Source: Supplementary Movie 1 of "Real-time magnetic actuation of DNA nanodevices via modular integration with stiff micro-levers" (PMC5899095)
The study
The authors build nanoscale devices from folded DNA (DNA origami) and join them to micron-long DNA lever arms carrying a magnetic bead, to test whether external magnetic fields can move the devices. This is a cell-free, in vitro system; there are no cells or organism.

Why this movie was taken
It is part of the mechanical characterisation of the lever arm on its own. The lever is a chain of "top" nano-bricks, each a bundle of 56 DNA double helices about 40 nm long and 24 nm wide, joined end to end and labelled with Alexa 488 (shown in cyan). For this type of measurement, levers were sandwiched between two casein-treated coverslips; the methods mention no magnetic bead or applied field for this preparation. Single panel, total internal reflection fluorescence (TIRF), recorded at 5 frames per second. No clock is printed, and the file contains many repeated frames, so playback time may not be real time. Scale bar 1 µm.

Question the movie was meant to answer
How, if at all, do the position, orientation and shape of a single lever change over time when confined between two coverslips?

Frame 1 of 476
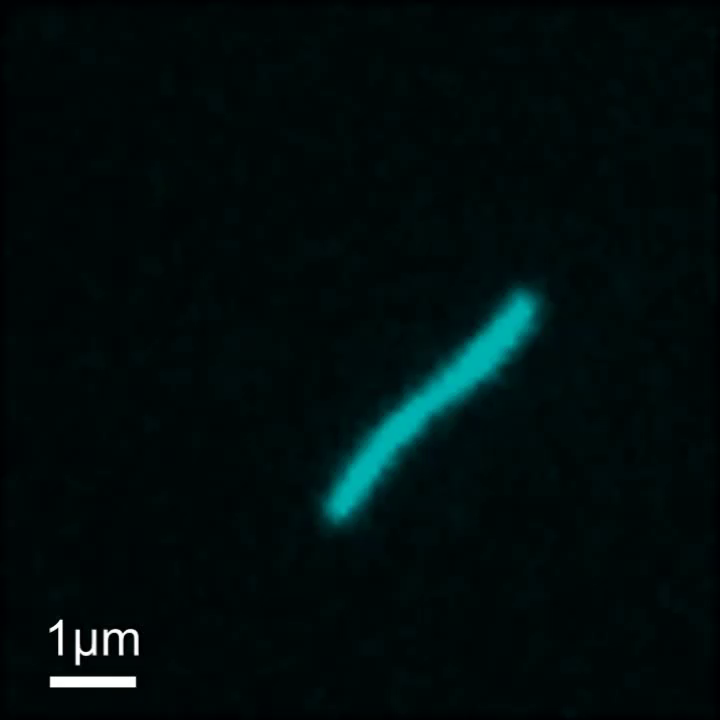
The object is a single DNA lever: dozens of 56-helix nano-bricks joined end to end into a semiflexible rod, with no motor, cell or fuel. Alexa 488 reports where the bricks are. The continuous signal spans about 3.3 µm, so at roughly 40 nm per brick the chain holds about 80 of them. Its apparent width is set by optical diffraction; the rod itself is only about 24 nm across.

Within each brick, crosslinked helices resist bending together, making the bundle far stiffer than one duplex, whose persistence length is known to be about 50 nm. The joints between bricks are probably more compliant. Water molecules continually strike the rod, so if it is free it should translate, rotate and bend thermally. The coverslips keep it nearly in plane, and casein is there to limit sticking. How much its curvature fluctuates will indicate how stiffly it could transmit a magnetic bead's torque to a device.

At this moment the lever is extended and unbroken, with a shallow S-shaped bend: its middle runs at a slightly different angle from its two ends. That fits a stiff rod caught in a gentle thermal bend, but a bend built in during assembly or a surface contact would look the same. Only later frames can separate these.

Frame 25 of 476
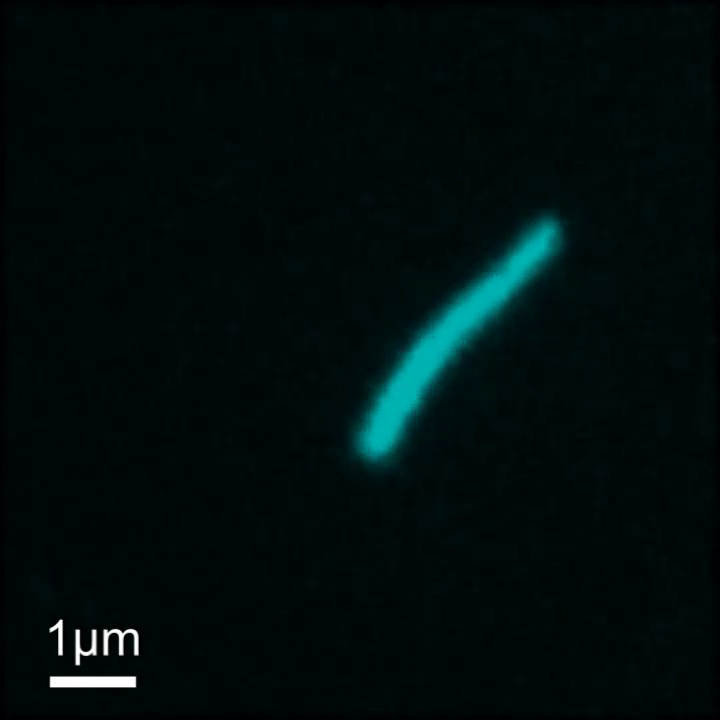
The lever is free: it diffuses and flexes between the coverslips, which rules out firm attachment along its length. It first slides about 0.7 µm along its own axis, then shifts about 0.35 µm sideways as its far end swings, leaving its centre nearly 0.8 µm from the start. A thin rod meets less drag lengthwise than sideways, so thermal motion would favour the axial slide, although one short track cannot exclude slow fluid drift. Its orientation swings about 6° one way, then back past the starting angle by a similar amount before easing. That reversal suits random thermal torque better than a steady turning force.

The bend changes too. The chain relaxes toward a single shallow arc, returns to a clear S at the end of the slide, then forms mostly one arc again. The far half therefore fluctuates, probably under thermal bending, while the trailing half keeps curving in the same sense, so a small built-in bend remains possible. End-to-end distance stays near 3.3 µm with no gap or sharp kink, showing that the brick joints hold and the chain resists tight bending.

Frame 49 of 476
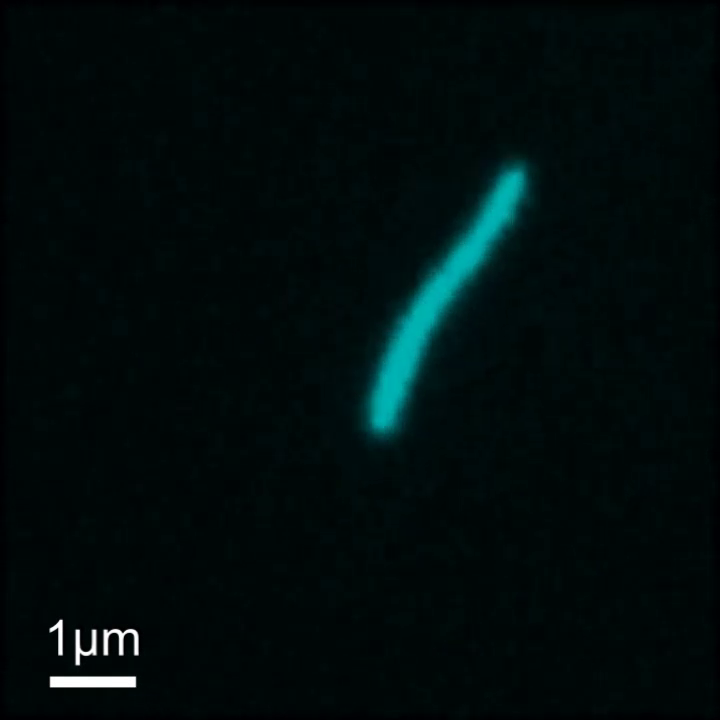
The lever keeps undergoing rotational diffusion, but now mostly by swinging about one end. The end of its persistently curved half stays within about 0.1 µm for most of the interval while the opposite end sweeps sideways. The chain turns about 8°, falls back a few degrees, then turns again, for a net 11°. That reversal fits thermal torque. The quiet end may have touched a coverslip briefly or just moved little by chance. A lasting anchor is unlikely, since by the end both ends have advanced together by a few tenths of a micron.

The curved half keeps the same sense of bend throughout, while the far half alternates between nearly straight and slightly reverse-curved. A thermal bend in a stiff rod this short should probably relax well within the 0.2 s frame time, so this strengthens the case for built-in curvature, perhaps from misfitted joints, with thermal flexing on top. End-to-end distance remains 3.2–3.3 µm.

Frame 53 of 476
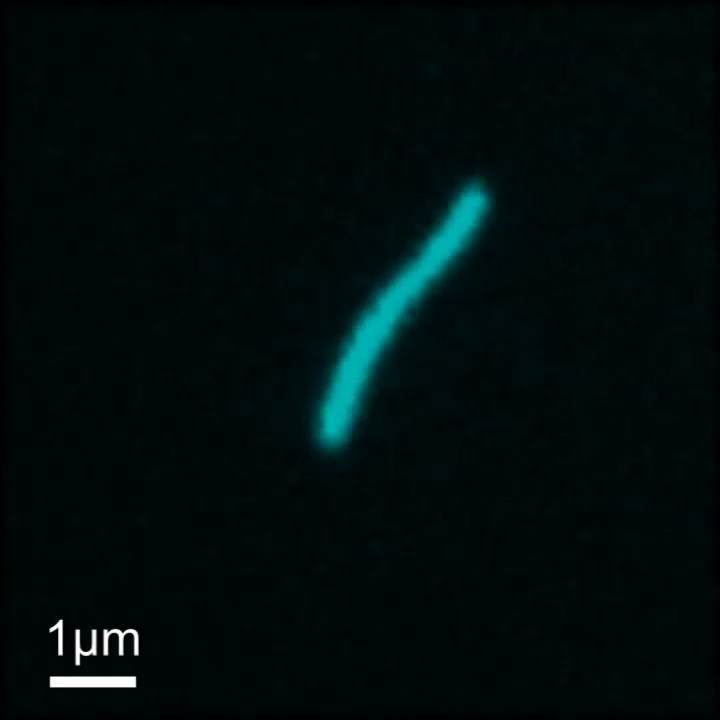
The whole lever now takes a translational step: both ends move the same way, by roughly 0.5–0.6 µm, and the chain turns only 2–3°. The end that had been nearly still moves slightly more than the other, so any contact holding it there was brief or never existed. This confirms that the rod is not tethered.

The centre moves about as far sideways as lengthwise, unlike the mostly axial slide at the start. Sideways drag on a thin rod is at most about twice the lengthwise drag, so thermal motion should produce both, though slow flow could also carry the rod broadside. The briefly broadened trailing end is probably motion blur or frame blending rather than fraying, since it is narrow again by the end.

The trailing half keeps its bend, slightly deepened, while the far half still curves gently the other way. That shallow S travelling with the moving rod further favours built-in curvature over a surface contact. End-to-end distance hardly changes, so the joints hold.

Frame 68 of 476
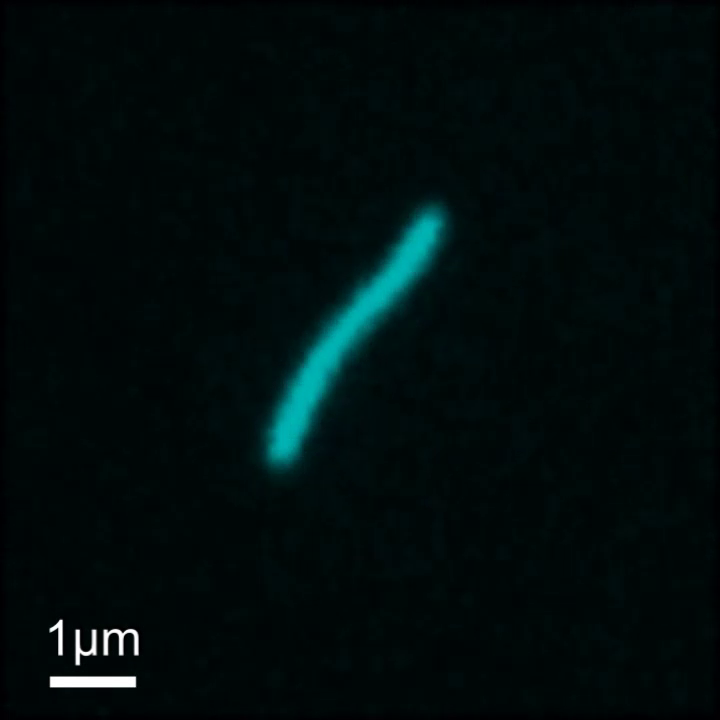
The lever keeps diffusing as a whole. At first its centre hardly moves while the chain swings about 5° one way, then the swing reverses and the rod slides toward the end of its curved half, also shifting sideways. The net step is about 0.6 µm, with only 1–2° of net turn. Such a reversal, followed by mixed axial and sideways motion, fits thermal kicks, though weak flow could contribute to the slide.

Theory predicts that a free rod this size in bulk water would turn roughly 25° in 0.2 s. Each distinct view is repeated two or three times in a regular pattern, as expected if 5-per-second images were padded for playback, so turns of a few degrees per view suggest strong extra drag, probably from the nearby coverslips. That drag also slows bend relaxation, yet the bow still changes from one view to the next, so its memory appears short. The curved half meanwhile flattens partly without reversing, and the shallow S returns, so a built-in bend remains likely. End-to-end distance stays near 3.3 µm.

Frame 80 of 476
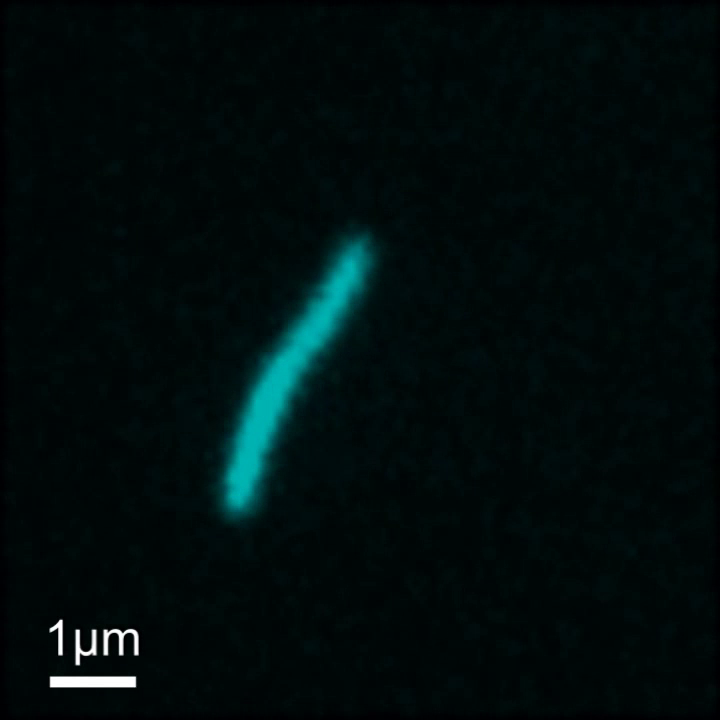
The lever keeps diffusing, sliding first and then drifting more broadside. Its centre moves about 0.8 µm, initially mostly along its axis toward the end of the curved half, then increasingly sideways while that slide fades. It also turns about 10°, pauses, then falls back 2–3°. Rotation that stalls and reverses fits random thermal torque opposed by drag. This is, however, the third interval in a row with net movement toward the same end, so weak flow added to diffusion is harder to dismiss.

The shape fluctuates around the same bias. The curved half bends more strongly during the turn, then partly relaxes without changing sense, while the far half goes from gently reverse-curved to nearly straight. Because the bend persists as the rod rotates and moves, although its depth changes from view to view, built-in curvature with thermal flexing on top remains the best reading. End-to-end distance stays at 3.3–3.4 µm, so the brick joints remain intact.

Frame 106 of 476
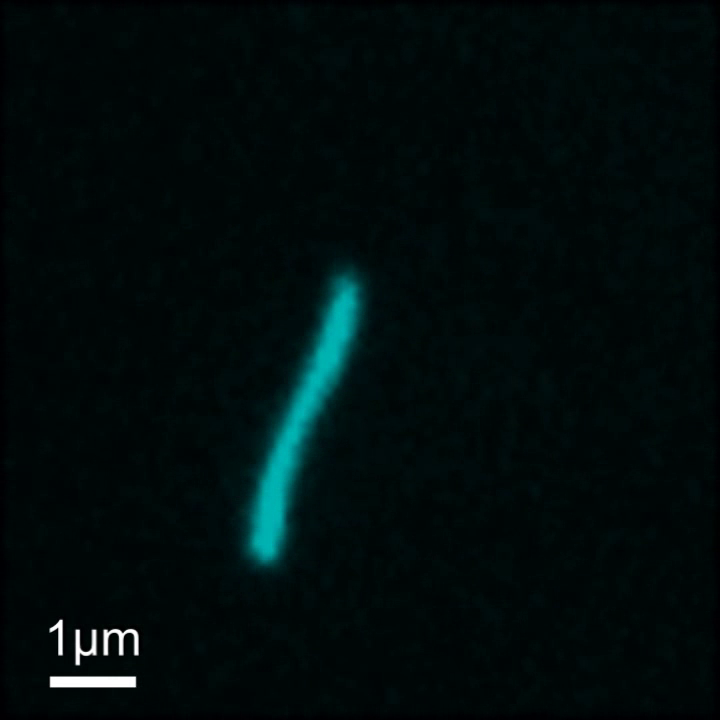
The lever keeps diffusing, and its slide reverses direction. Its centre first drifts about 0.3 µm toward the far, straighter end and sideways while the chain rocks about 4° and back. The rod then swings about 7°, slides roughly 0.8 µm back toward the end of its curved half and turns another couple of degrees. The net shift is again toward that end, about 0.5 µm, but the initial backward move makes steady flow less likely than I suggested last time. Fluctuating flow remains possible. Random thermal forces acting separately on translation and rotation would explain why the rod can drift with no net turn and then do both.

The arc deepens to about 0.2 µm, flattens to about 0.1 µm, then deepens and flattens again, always in the same sense. Such rapid changes are hard to square with one slowly relaxing thermal bend. When the arc is shallow, the far half's reverse curve shows more clearly and the S returns at the new angle. Thermal flexing around a built-in bend still fits best. End-to-end distance stays near 3.3 µm, with the joints intact.

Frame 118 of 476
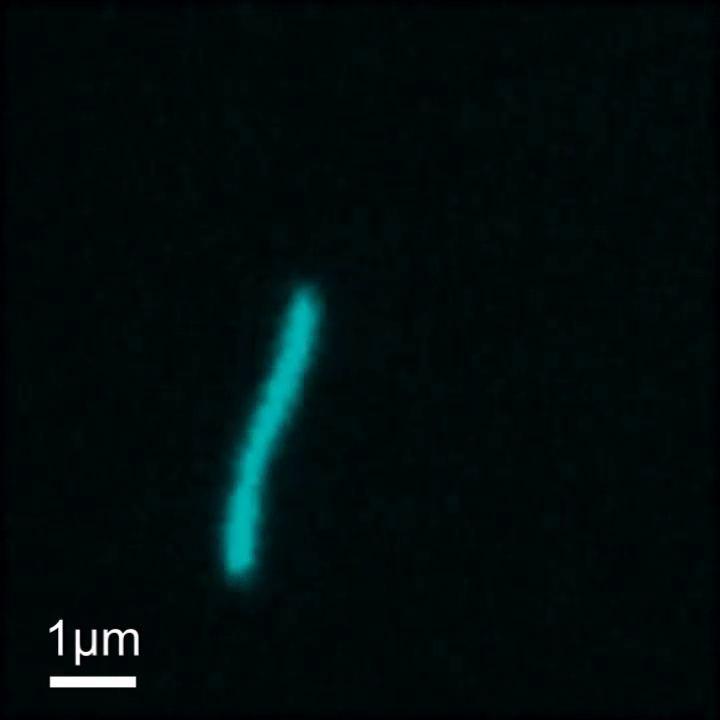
The lever diffuses lengthwise first and then broadside, its rotation reversing between the two. Its centre slides about 0.2 µm toward the end of the curved half while the chain turns roughly 3°. It then shifts nearly 0.4 µm sideways and swings back 6–7°, past its starting angle, with the far end moving more than the curved-half end. That change of direction suits independent thermal kicks to position and angle. However, this is the fifth interval in a row with some net movement toward the curved-half end, so I discounted weak background drift too readily last time.

The bend is the more informative part. The curved half flattens until the chain is a faint, balanced S, close to straight, then bends again in the same sense within a view or so. Thermal flexing around a bent resting shape, probably set by slightly misfitted brick joints, would do this, although a chance thermal return to the same side remains possible. End-to-end distance stays near 3.3 µm.

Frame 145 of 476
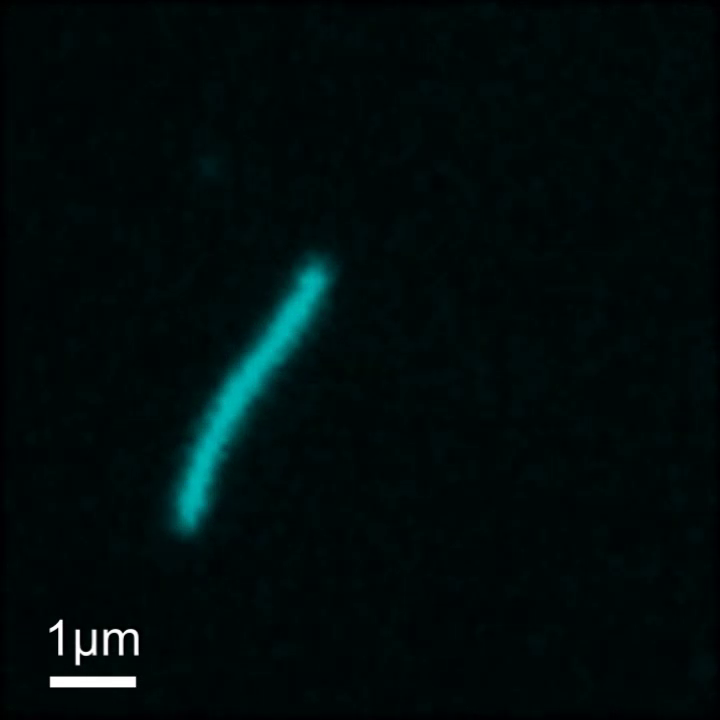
The lever undergoes its largest turn so far, mainly rotational diffusion about its own middle. The chain swings about 18–19° in all, roughly 10° of it in a rapid phase when its centre moves less than 0.1 µm and the two ends sweep in opposite directions by equal amounts. Thermal torque on a free rod would do this, whereas an anchored end would act as the pivot. The chain then turns back about 4° while shifting roughly 0.3 µm.

The net shift is about 0.5 µm, partly sideways and partly toward the far, straighter end. That breaks the run of movement toward the curved-half end, weakening the case for steady drift, though variable flow remains possible.

The curved half bends more as the turn peaks, to about 0.25 µm, then partly relaxes without changing sense. The far half passes from gently reverse-curved to nearly straight, leaving one shallow arc. A built-in bend with thermal flexing still fits best, because drag on a rod turning about its middle should load the two halves in opposite senses, making an S rather than one arc. End-to-end distance stays near 3.3 µm, so the chain turns without buckling or breaking.

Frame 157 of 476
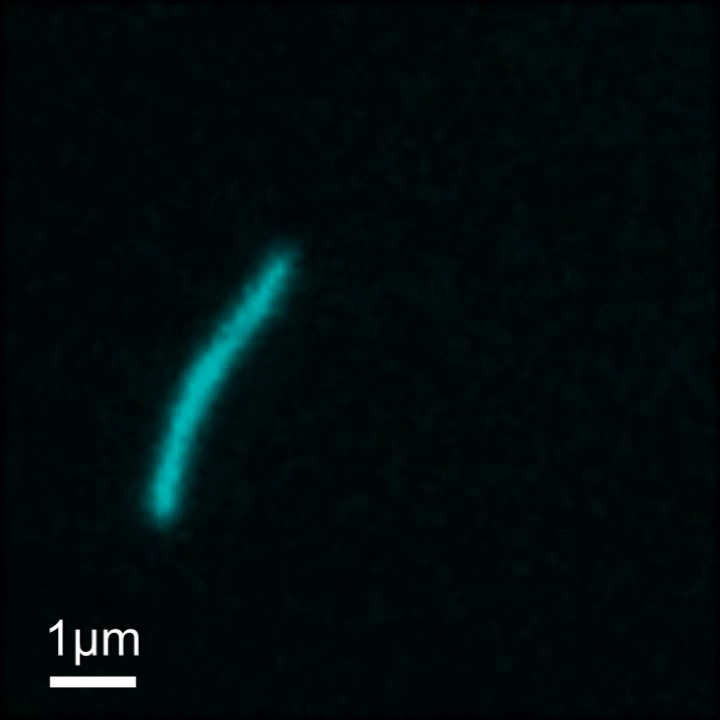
The lever first pivots gently and flattens, then takes a broadside step while bending more strongly, which fits thermal kicks acting on position, angle and shape together. The chain turns about 4° while its centre moves only about 0.1 µm, then pauses. Next its far end moves sideways about 0.3 µm, adding a few degrees of turn, and the curved-half end follows and cancels it. The net result is a shift of about 0.4 µm, mostly sideways, with only 1–2° of turn. The far end blurs during this step, then sharpens, probably from motion or brief tilting in the evanescent field rather than loosened bricks.

The bow depth falls from roughly 0.2 to 0.1 µm as a shallow S returns, then rises to about 0.25 µm. The bend still peaks about two-fifths of the way along, on the side of the curved half, so thermal flexing has deepened the arc rather than moved it. Its constant sense and place favour built-in curvature. End-to-end distance stays near 3.2–3.3 µm and the joints hold.

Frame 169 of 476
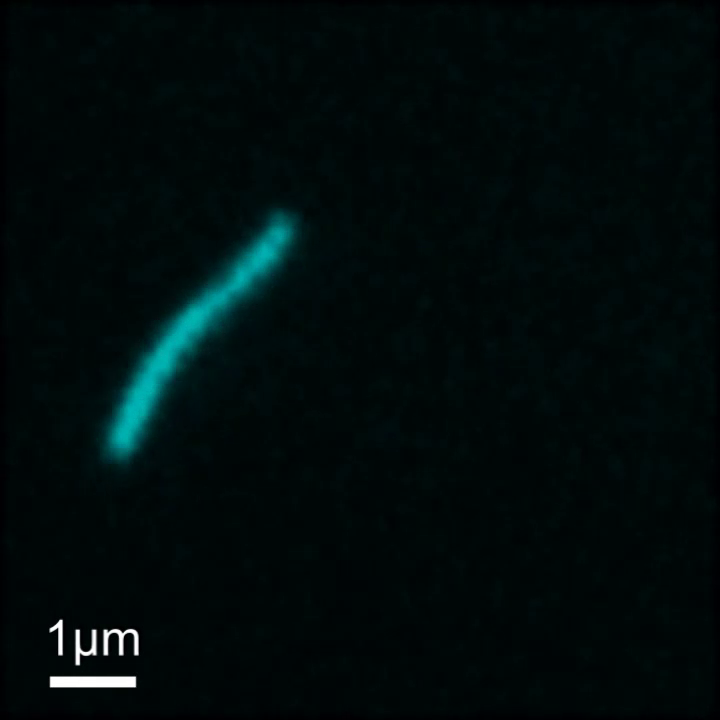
The lever first turns and straightens, then shifts broadside as it bends again, so thermal forcing is still acting on both its orientation and its shape. Nearly all of its roughly 10° net turn comes in one early swing, when the curved-half end sweeps about 0.6 µm sideways, the far end hardly moves sideways and the whole rod slides about 0.35 µm toward that far end. The turn then stops, and both ends move sideways together. The centre's net shift of about 0.6 µm is partly sideways and partly toward the far, straighter end, which again argues against steady drift toward the curved-half end.

During the swing the curved-half end dims while the far end briefly brightens, then the balance recovers. Opposite changes at the two ends suggest that the rod tilts in the evanescent field, though motion during exposure could add to it; lasting brick loss is unlikely.

The bow falls from about 0.25 µm to under 0.1 µm, then returns to over 0.2 µm in the same sense, with a slight reverse curve toward the far end. This repeated, quick return supports thermal flexing around a built-in bend.

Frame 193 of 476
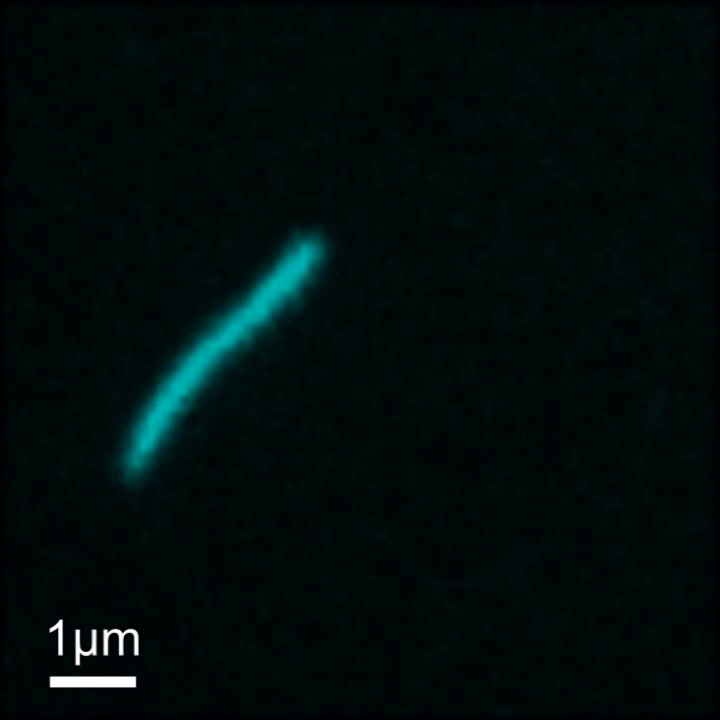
The lever keeps diffusing, first in angle and then in position, as expected for thermal kicks on an untethered rod. It turns about 5° one way, then swings back by a similar amount while its centre drifts only about 0.1–0.2 µm. It next slides roughly 0.25 µm lengthwise toward the far end and finally shifts broadside. The net result is about 0.35 µm, almost all sideways, with only 2–3° of turn. The lengthwise slide is partly undone, again arguing against steady flow along the axis.

The far end leads the broadside step. The far half broadens and dims as it leads, then sharpens, so motion during exposure looks the likeliest explanation, though frame blending could add to it.

The bow eases to little more than 0.1 µm as the chain swings back, deepens to about 0.2–0.25 µm through the slide and broadside step, then eases again, always in the same sense. This is consistent with a built-in bend plus thermal flexing. End-to-end distance remains 3.2–3.3 µm.

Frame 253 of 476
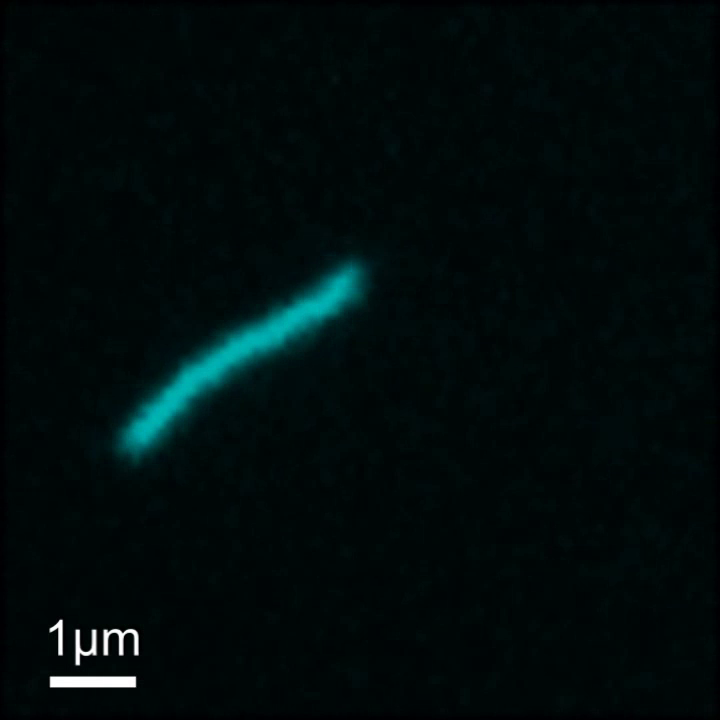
The lever slides along its axis, then undergoes its largest turn so far, as expected for an untethered rod driven by thermal kicks. It first moves about 0.6 µm toward its far end, rocking 4–5° but with little net rotation. After a quieter spell of small reversing turns, it swings about 20°. Its ends sweep in opposite directions, the far end farther, so neither is anchored. It then turns back roughly 8° while drifting sideways and toward the curved-half end. The early slide is largely undone, leaving a net shift near 0.25 µm and a 14° turn, which argues against steady flow.

The bow deepens briefly to about 0.25 µm in the quiet spell, has already eased before the swing, stays near 0.1–0.15 µm during it, then partly recovers in the same sense. The changes do not track the turn closely, which again fits thermal flexing around a built-in bend.

A faint notch in the far half soon after the slide is gone by the next view. It is probably a frame-blending or scan-seam artefact rather than an opened joint, because end-to-end distance stays at 3.2–3.3 µm.

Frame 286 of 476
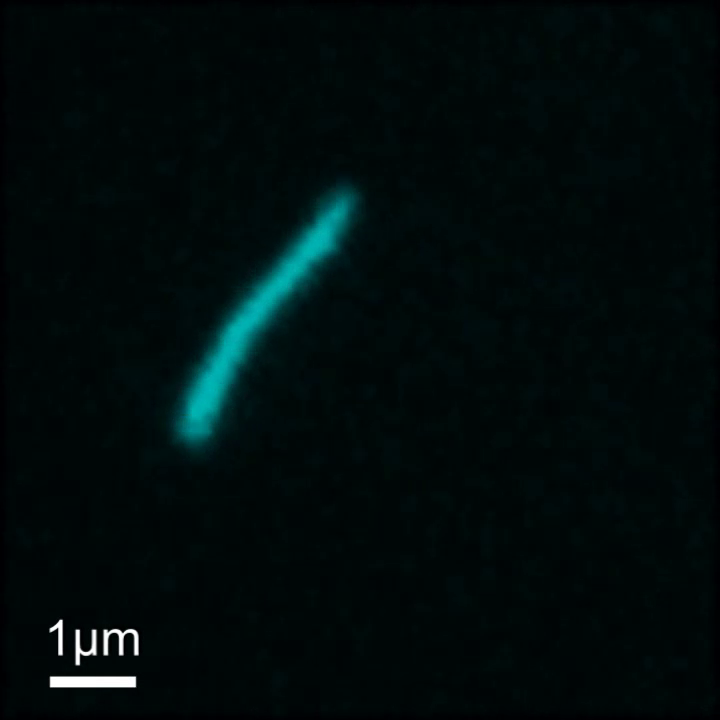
The lever goes through its most sustained rotation so far, consistent with accumulated thermal torque on an untethered rod. It first shifts about 0.7 µm, mainly lengthwise toward its far end, while turning back roughly 4°. It then swings about 23° the other way, slowing midway. At first the curved-half end moves little as the far end sweeps, but that end then moves 0.3–0.4 µm, so any contact was brief. Finally the rod slides about 0.2 µm toward its far end with almost no turn. One-way swings occur by chance in a random walk, though local shear flow could contribute.

The bow stays near 0.15–0.2 µm in the same sense, while the far half loses most of its slight reverse curve. An arc that persists through such a long swing, without becoming deeper or turning into an S, points to built-in curvature rather than drag. End-to-end distance remains 3.2–3.3 µm, with the joints intact.

